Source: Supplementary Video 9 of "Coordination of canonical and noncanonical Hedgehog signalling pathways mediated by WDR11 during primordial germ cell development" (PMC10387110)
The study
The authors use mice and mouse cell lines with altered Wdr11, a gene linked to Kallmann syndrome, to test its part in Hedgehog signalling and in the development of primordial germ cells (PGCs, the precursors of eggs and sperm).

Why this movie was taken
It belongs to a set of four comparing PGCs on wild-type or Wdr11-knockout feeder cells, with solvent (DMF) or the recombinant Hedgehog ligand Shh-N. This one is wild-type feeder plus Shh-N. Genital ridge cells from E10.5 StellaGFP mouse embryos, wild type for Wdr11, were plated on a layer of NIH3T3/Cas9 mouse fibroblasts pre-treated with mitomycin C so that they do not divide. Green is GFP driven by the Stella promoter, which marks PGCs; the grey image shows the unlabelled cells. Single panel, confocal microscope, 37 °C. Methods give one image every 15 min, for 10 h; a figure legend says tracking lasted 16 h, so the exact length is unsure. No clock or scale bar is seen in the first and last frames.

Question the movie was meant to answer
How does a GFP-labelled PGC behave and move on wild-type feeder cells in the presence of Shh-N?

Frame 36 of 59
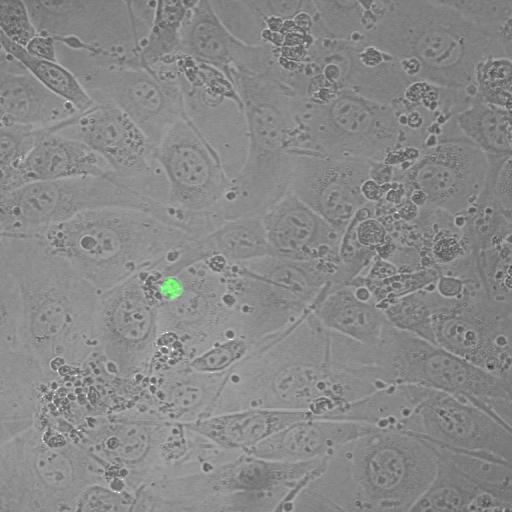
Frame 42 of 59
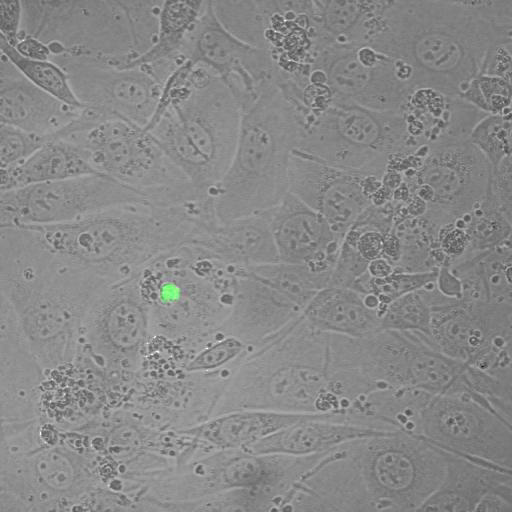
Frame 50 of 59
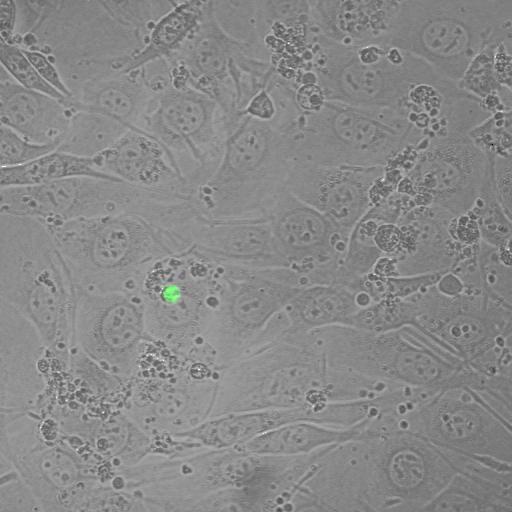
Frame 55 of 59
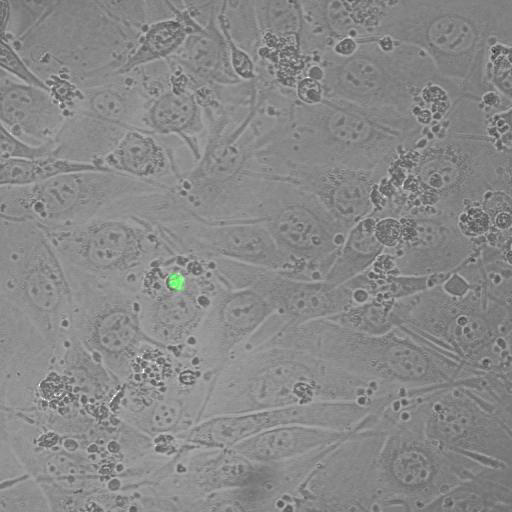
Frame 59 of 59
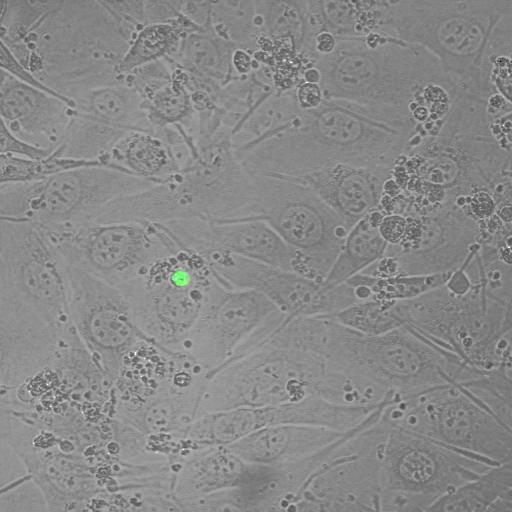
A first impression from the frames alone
Sudden loss of GFP-bright area and signal with a dark crescent: possible shedding of PGC material. Seen (and measured in the earlier notes): GFP-bright area and total GFP drop within a few frames and stay low; a dark crescent remains beside the GFP disc on the companion side; a faint GFP-like speck appears among the companions near the end. The PGC moves again afterwards, so the loss does not look like death. Established: nematode PGCs shed large lobes that neighbouring cells remove, and stressed mammalian cells can drop blebs. Inference: this PGC may have lost or had removed a piece of cytoplasm, or formed a GFP-poor bleb. Rising out of the optical section or rounding up remain strong alternatives, so the observation is firm but its cause is not.

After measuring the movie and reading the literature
Green signal shrinks more than the cell's outline
In one migrating mouse germ cell the green signal shrinks by about a third within a few frames while the grey outline changes little and no piece is seen leaving; shedding was not shown, and the cause cannot be tested without images at several depths.

What cannot be tested comes first. Whether this germ cell lost material needs images at several depths and a membrane label. The movie has neither, so every cause below is inference, and all of it concerns one cell in one movie.

Nematode primordial germ cells lose lobes to neighbouring gut precursors and end with less than half their volume. The first reader asked whether a mouse PGC did something similar.

The green signal does fall. Between frames 43 and 45 the disc went from 352 to 236 px and later settled near 280; the total fell by about a third and never recovered past 0.78 of its earlier level. Noise is about 6% and the field stayed in focus.

The outline changes much less. GFP diameter fell by 3.2 px; the grey outline by 0.6 px (interval -1.4 to 0.3) and later 1.0 px (-1.8 to 0.0). The same method found a 4 px loss of outline earlier in this cell, so it can detect shrinkage. It does not exclude a small loss of volume. I see no neck or fragment in frames 43-46.

The crescent is not new: a left gap of similar width existed in frames 1-15, closed in 37-43 and returned. Left gaps also occur, variably, in the two PGCs measured in Movies 8 and 11. Still, the change at the drop is one-sided, which a simple vertical shift of a uniform cell would not give.

The speck lasts two frames, more than ten frames later, and is far too faint to hold the lost signal; a similar patch appears once in Movie 11.

The wider count went against my first reading that other cells lack such a step. Of 10 other PGCs in five movies, 4 show a fall at least as large, and in 2 it lasts; three of the four fade to nearly nothing by the end. Loss of green is therefore not unusual in these cultures, although this cell remains bright.

I put a shift relative to the imaged slice, tilt or internal redistribution at about 50%, and compaction or decline in culture at 30%, raised because the outline had already shrunk. A bleb is 8% and shedding 6%. I file it as an artefact in the sense that the fall in one section is read as lost material; that cause is inferred, not shown.

The paper uses these movies for motility and counts (Fig. 8) and does not describe the event in the passages read. Nothing new is established. The practical lesson is that GFP area in one section should not stand for PGC size.

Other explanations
(1) Compaction or decline of a cultured cell: 0.3 (raised). For: the grey diameter fell 4 px before the drop, and GFP falls as large occur in 4 of 10 other PGCs, 3 of which fade to nearly nothing by the end. Against: mean intensity does not rise at the step; the cell is still bright in frame 59. (2) GFP-poor bleb on the left: 0.08. For: one-sided. Against: the outline did not grow and the gap was there in frames 1-15. (3) Shedding or removal by neighbours: 0.06. For: one-sided loss, possible small loss of outline, faint speck on a neighbour. Against: no fragment at the time; speck 12-14 frames later, two frames long, far too faint. (4) Codec or clipping alone: 0.03. Against: lasts 15 frames. The remaining 0.03 is unassigned. All are judgements.

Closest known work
Nearest, opened: PMC9536838 (passages). C. elegans PGCs form lobes that endodermal cells cannibalise and end at less than half the volume. Same: the idea of PGC material lost to neighbours. Differs: volume and lobes are measured there; here neither a lobe nor a clear loss of outline is seen. PMC13226715 (passages): Stella-ECFP mouse germ cells bleb reversibly at the mitosis-to-meiosis transition, with no detectable organelle transfer; later stage, whole gonad, frames seconds apart. PMC12998503 (passages): protrusions and rupture in migrating mouse PGCs. PMC7181751 (passages): same group, Shh-N and PGC motility. PMC6391022: abstract only. What is left as new: nothing shown; only an unexplained one-sided fall of GFP in one cell.

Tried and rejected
Stage refocus or jump: rejected. Noise: rejected. Circle fit to the outline: unstable, replaced by edges in x and y (stopped with an error before the dim Movie 11 cell) and by six diameters with bootstrap intervals and an earlier change as check. In x and y separately, grey width went 17.0 to 17.0 to 18.0 and 18.0 to 15.5 to 17.0, so the y width did dip. My first statement that other movies lack a comparable step covered only well-lit cells; the wider count goes against it and it is withdrawn. "The cell stayed whole" is also withdrawn as too strong. No physical size is given because no scale is shown.

